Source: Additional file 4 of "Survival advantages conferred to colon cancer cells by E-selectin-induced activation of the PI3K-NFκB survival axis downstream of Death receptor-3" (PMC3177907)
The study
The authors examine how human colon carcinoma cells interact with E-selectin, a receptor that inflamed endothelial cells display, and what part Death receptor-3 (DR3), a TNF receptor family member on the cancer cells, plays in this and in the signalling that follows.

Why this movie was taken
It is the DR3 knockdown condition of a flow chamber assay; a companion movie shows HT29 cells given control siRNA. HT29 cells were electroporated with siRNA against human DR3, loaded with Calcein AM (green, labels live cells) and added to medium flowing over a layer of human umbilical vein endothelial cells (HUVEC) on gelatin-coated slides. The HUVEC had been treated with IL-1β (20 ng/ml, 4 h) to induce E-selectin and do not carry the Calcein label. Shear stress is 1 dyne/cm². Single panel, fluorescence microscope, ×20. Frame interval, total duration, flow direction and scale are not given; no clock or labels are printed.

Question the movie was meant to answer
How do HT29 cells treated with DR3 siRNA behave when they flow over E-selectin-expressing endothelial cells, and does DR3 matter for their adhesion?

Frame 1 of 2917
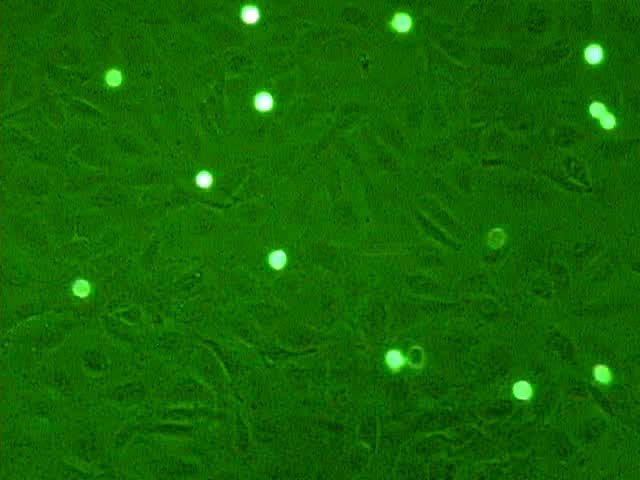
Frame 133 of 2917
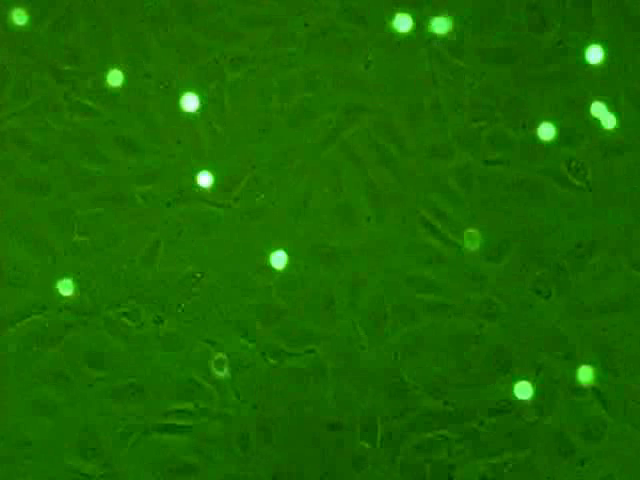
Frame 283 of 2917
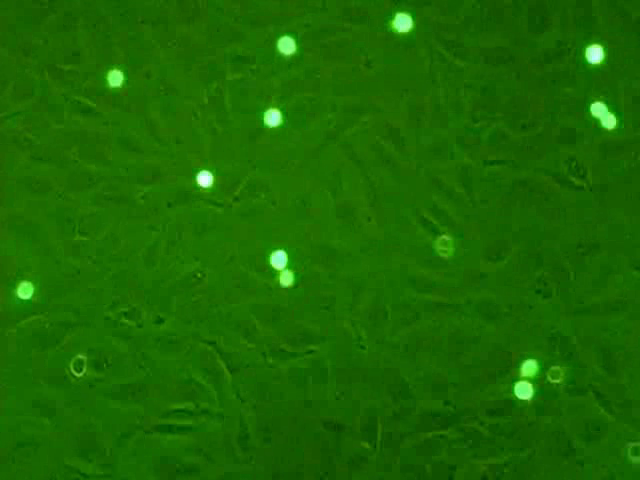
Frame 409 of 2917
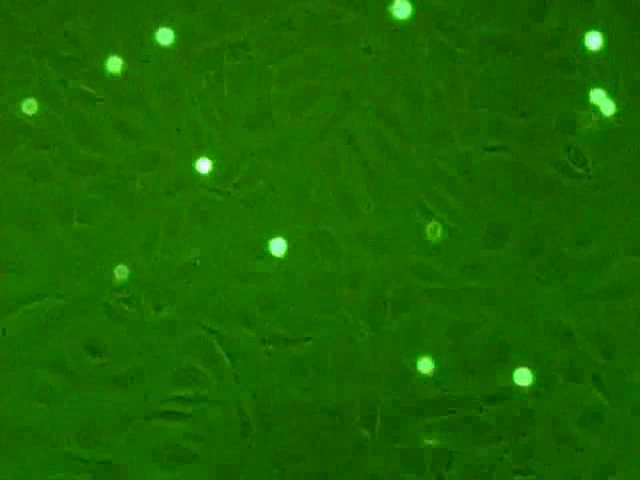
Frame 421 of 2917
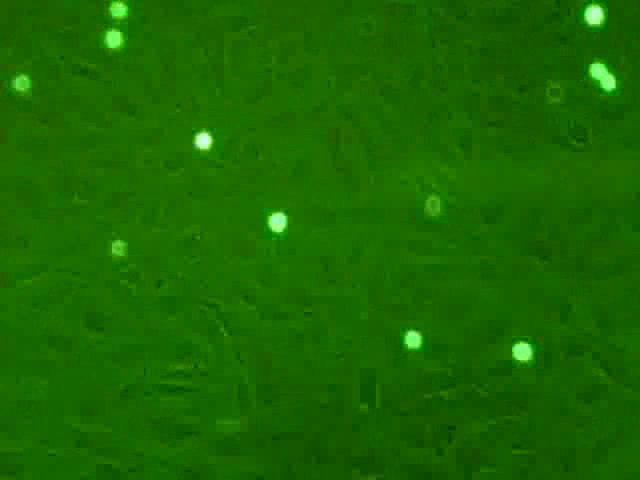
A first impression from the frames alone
The held and rolling HT29 pools hardly exchange: held cells stay held, and no bright roller is seen to become firmly held. Seen: on the first patch the same held cells (single cells plus the touching pair) keep their places through frame 409. All but one, lost when the field shifted, are still there at 584. The other bright cells roll through and are replaced. On the last patch two anchored groups stay put for over 770 frames while every single cell rolls, lets go or passes. Established: selectin rolling normally comes before arrest, so some rollers should convert. Inference: held cells may have attached under different conditions, for example before steady flow or in an early capture phase. Alternatively, DR3 may be needed mainly for the step from rolling to arrest rather than for tethering. This would make the knockdown defect one of state transition, which the background does not mention. A dim mid-field cell is a possible exception.

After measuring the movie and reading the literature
Stuck and rolling cells rarely swap, even controls
In this film none of 24 tracked rolling colon cancer cells with DR3 knocked down became firmly stuck, but long stops are also uncommon in control cells, so the film is too small to show that DR3 is needed for a rolling cell to stop.

What is seen. In the knockdown movie held and rolling cells do stay apart. Of 24 deduplicated roller tracks, none paused for 100 frames or more; the longest pause was 70. No held cell was seen to start rolling. Nearly all the evidence comes from the first patch, 21 of the 24; the last patch has only three rollers. Two held cells, not one, leave at the field shift, both over the top edge. A dim cell slows from 0.18 to 0.04 pixels per frame and is still creeping.

What was tested. The inference was that DR3 matters mainly for the step from rolling to arrest. The control siRNA movie also has a large, stable held pool with cells rolling through it. Its rollers do sometimes stop: 7 of 55 tracks pause for 200 frames or more, and at least four rolled-in cells nearly stop in the crops, one leaving a held cluster after about 600 frames. That movie is filmed far longer without a break, so I cut it into windows as long as the first knockdown patch. Then 3 of 48 control rollers and 0 of 21 knockdown rollers make such a stop (p = 0.55). About half an arrest was expected, so seeing none is uninformative.

What speaks against my reading. Shorter pauses are clearly rarer per knockdown roller: 60 frames or more in 2 of 21 against 25 of 48 (p = 0.001), and 100 or more in 0 of 21 against 9 of 48 (p = 0.049). Per frame of rolling the difference is weak (P = 0.16 and 0.20), since knockdown cells move faster (median 0.54 against 0.34 pixels per frame) and leave sooner. The held-to-rolling ratio is lower than control on the first patch (1.7 against 3.5) but higher on the last. A DR3 effect on arrest is therefore possible; weaker attachment overall would give the same pattern. The antibody movies do not settle it: their clips are short and rollers few.

What is untested. With one movie per siRNA arm, hand-chosen fields and no stated frame interval, DR3 as the cause cannot be tested. When the held cells attached cannot be tested either, as no movie records the start of flow.

The paper reports attached cells per field only (Figure 1D) and does not separate held from rolling cells. HT29 cells both rolling and firmly adherent on E-selectin are known (PMC2822933). What remains new is a small exchange count, of modest interest.

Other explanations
1. DR3 is needed mainly for rolling-to-arrest (about 15%). For: 0 of 24 against 7 of 55 long pauses untrimmed, fewer 60- and 100-frame pauses, lower held:rolling ratio on patch 1. Against: matched windows give 0 of 21 vs 3 of 48, p = 0.55; the ratio is higher, not lower, on the last patch; a dim knockdown cell nearly stops; tethering loss or faster rolling alone could shorten pauses.
2. Knockdown weakens attachment generally, with fewer held cells, fewer rollers and faster, less pausing rolling (about 50% as a cause of the numbers; compatible with the best reading). For: median speed 0.54 (24 tracks) vs 0.34 px/frame (55 tracks), nominal p = 0.0003; fewer pauses. Against: antibody movies do not follow DR3 status clearly (S2 anti-DR3 0.29, S1 irrelevant antibody 0.20, few tracks); frame interval, scale and exact flow are not given. Fast-streak rates are similar (0.28-0.64 vs 0.51 per frame), so a lower supply of cells alone is unlikely.
3. Held cells attached before steady flow or early in the run (about 60% for origin, not exclusive). For: nearly all are present when clips begin. Against: never filmed; some control cells do stop under flow.
4. Drift, frozen frames or tracking errors (below 3% for the main observation). No frozen pairs in the main movie; the same tracker finds stops in control.

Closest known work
Nearest: PMC2822933 (opened, passages). HT29 on purified E-selectin show firm adhesion and rolling in the same field (about 8 adhering and 23 rolling at 0.55 dyn/cm2 with 5 ug/ml). Same: coexisting pools. Left as new: only an exchange count per tracked cell on IL-1β HUVEC.
PMC10560084 (opened, passages): HT29 and other lines on IL-1-stimulated HUVEC scored as firm, rolling or tethering; E-selectin and sialic acid matter for firm adhesion. No DR3 and no exchange rates in the passages read.
PMC3974700 (opened, passages): an aptamer blocks HT29 adhesion to E-selectin; no exchange in the passages read.
PMC5663538 (abstract only): persistent rolling on E-selectin by metastatic cells.

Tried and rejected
First detector jittered on saturated cells. The second still gave two peaks on some large cells, so the roller counts and Poisson-type figures from checks are withdrawn in favour of deduplicated ones. Whole-movie control (1,501 frames) allows longer pauses than the knockdown clips, so it was cut to matched windows. Window comparison of held positions gave false 'new/lost' cells from slow rollers. Not all seven automated control pauses were checked by eye; one at (444,446) lies in a crowded cluster and may be an identity swap. The right-edge arrest near (609,184) was missed by the dedup roller filter but is visible. Speed difference is not claimed as a DR3 effect.

